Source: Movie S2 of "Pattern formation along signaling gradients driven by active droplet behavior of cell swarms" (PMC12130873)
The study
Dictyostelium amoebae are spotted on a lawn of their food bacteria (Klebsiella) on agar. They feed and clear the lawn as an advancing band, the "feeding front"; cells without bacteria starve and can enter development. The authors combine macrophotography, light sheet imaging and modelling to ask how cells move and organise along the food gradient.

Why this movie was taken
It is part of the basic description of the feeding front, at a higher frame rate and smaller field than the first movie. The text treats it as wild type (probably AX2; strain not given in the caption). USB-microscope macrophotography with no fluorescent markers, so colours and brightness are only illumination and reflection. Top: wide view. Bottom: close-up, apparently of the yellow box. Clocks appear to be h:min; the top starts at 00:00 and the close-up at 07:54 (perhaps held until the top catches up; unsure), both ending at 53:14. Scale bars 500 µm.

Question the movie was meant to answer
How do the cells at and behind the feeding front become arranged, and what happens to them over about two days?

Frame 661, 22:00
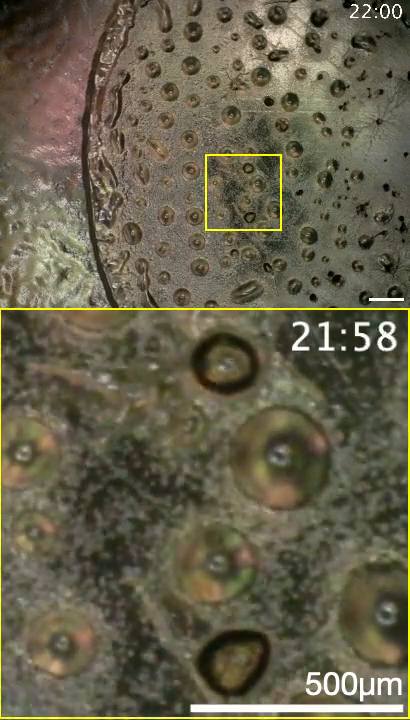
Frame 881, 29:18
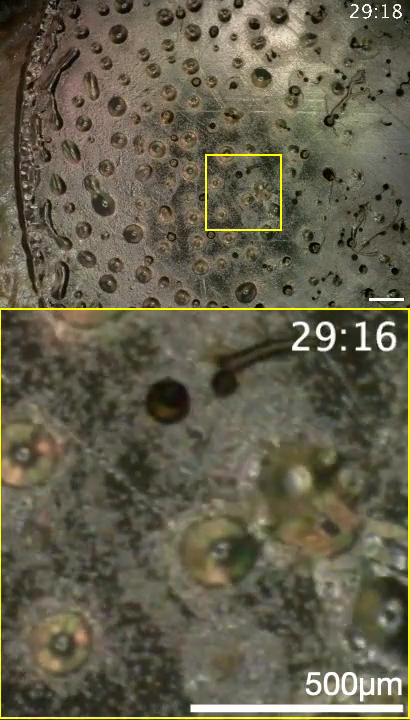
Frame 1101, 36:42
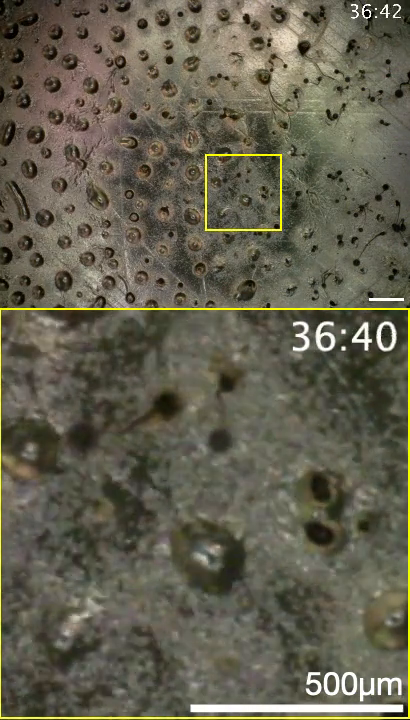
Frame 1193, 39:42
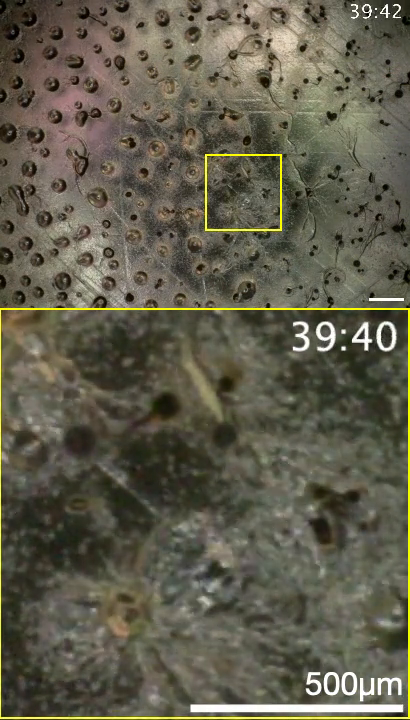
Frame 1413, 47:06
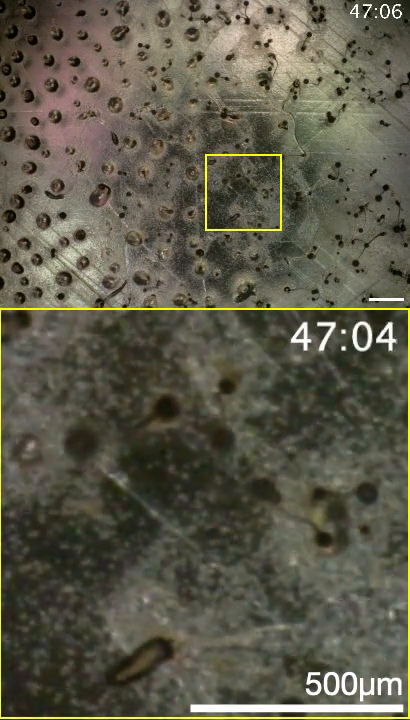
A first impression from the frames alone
A second wave of mound break-up seems clustered in time rather than following the front. Seen: in the box the lower-left mound breaks up from about 35:22, the middle one from 37:40, the upper-left one by about 38:10 and the right one after 39:40, although they were shed over several hours and differ in size. In the same window a mound pair more than a millimetre nearer the front sprouts branching streaks (36:30), and long streams form behind the box (38:12). The first streaming stayed about 2 mm behind the front. Inference: a private starvation timer per mound should spread these events along the front's path; clustering suggests a shared trigger such as relayed cAMP, a diffusible factor, or drying or temperature. Many mounds nearby stay smooth, so any trigger is not sufficient.

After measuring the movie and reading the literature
Clump break-up trails the feeding front
Clumps of starving amoebae that scatter do so roughly a day or more after the feeding front has passed, in order of passage, so the apparent clustering in time is mostly front-following, perhaps in batches.

First, what is missing or against. No cAMP reporter, environmental log or single-clump manipulation exists here, so cause is untested. Neighbour tests for synchrony were negative in both movies. And the front-following rule below holds for clumps that scatter, not for all.

When Dictyostelium eats outward through a bacterial lawn it leaves round clumps. Loose cells between them aggregate first; clumps hold out, then scatter and re-aggregate, or form tips in place. The first reader thought break-ups near 35-40 h were clustered in time rather than following the front.

Three of the five cited events stand as break-ups or late streaming inside the box's cluster: #55, #46 and #57 at 35.4-36.3 h; the streams behind the box are also a late event. Two are wrong. The mound pair nearer the front is first-wave streaming of loose cells beside largely smooth mounds, 13-14 h after the front. The right box mound first broke at 27.4 h, not after 39:40. A larger set at 21-26 h was missed.

Among 28 dispersing mounds, break-up rises with front passage with slope 1.25 [0.96-1.47]; lag median 23.9 h. In Movie S1, 52 clumps in hidden-clock strips give 0.96 [0.76-1.17], lag 31.6 h. A shared plate clock predicts 0. The acaA- colony shows no such bands. Against: all 49 scored S2 mounds give 0.56 [0.35-0.85] and the 17 changing in place give -0.12; six of those change with the first streaming. Right of the box alone the slope is 0.49 [-0.03-1.36]. An automatic S1 timing gave negative slopes, though it caught late events. Thirty-two listed S2 mounds were not in the timed strips and seven S1 clumps had not broken.

Could neighbours still be released in batches? A two-step model beats a line in the cleaner sets (S2 n=28, p=0.0135; S1 n=43, p=0.001) but not the fuller ones (S2 n=43, p=0.106; S1 n=52, p=0.23). Gaps in break times are not unusual. First streaming in S1 does move in jumps near 15, 22, 30 and 35 h. This is a lead from one colony, and clump rows could mimic it.

The source paper already reports a clump lifetime near 24 h, survival through neighbours' signalling, and cAMP-dependent dispersal; SI Fig. S1C shows this clump pair. Figs 1, 3, 4 and SI Fig. S7 plot no break-up times. Six searches found no match.

Verdict: the headline fails by the reader's own refutation test for dispersing clumps; the remainder is ordinary clump lifetime plus an unproved batch idea.

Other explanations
1) Whole-plate clock (temperature, drying, light), about 3%: excluded as main cause by slopes near 1 in both movies; humidified dark chamber at 22 C. No logs exist to check it directly.

2) Batches: a local shared trigger on top of age, about 45% as an added factor. For: a two-step model beats a line in S2 dispersing mounds (n=28, p=0.0135; n=32 with fading, p=0.0045) and in unambiguous S1 clumps (n=43, p=0.001; levels 32.1 and 39.1 h). Against: not in the fuller sets (S2 n=43, p=0.106, line fits better; S1 n=52, p=0.23); break-time gaps not unusual (S2 p=0.11-0.15; S1 p=0.41 and 0.30); neighbours no more alike than chance after removing front time (S2 p=0.28; S1 p=0.30 and 0.40). Rows of clumps could also make steps.

3) Purely private timers, about 40%: consistent with slope near 1; weakened by the 8.3 h sister difference and by varying lag.

4) Clump size: not tested adequately; radius failed for some mounds.

5) Image artefact: excluded for the main events; cells visibly scatter and re-stream.

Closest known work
PMC12130873 (opened): nearest; same movies, same clumps; reports ~24 h lifetime and cAMP-dependent dispersal. Left as new: the per-clump ordering by front passage (28 mounds, 52 clumps) and the unproved batches. PMC4184345 (opened, passages): some starved cells do not aggregate; same theme of uneven developmental timing, no clumps behind a front. PMC6478855 and PMC6408547 (abstracts only): cAMP waves in mounds; signalling centres; neither treats clump break-up. Six searches found no stepwise break-up behind a front; open-access titles and abstracts only.

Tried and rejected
Automatic mound finding gave 289 mostly false hits. Automatic S2 break times caught first-wave streams or late events. Automatic S1 timing gave slopes -0.39 and -0.10, against my reading; replaced by hidden-clock manual scoring. Size vs lag failed overall (NaNs); a positive correlation in the 17 in-place mounds (rho 0.62, p=0.008) is unadjusted and unpursued. Blinding was partial: I had seen coarse S2 strips, and some S1 strips, first.

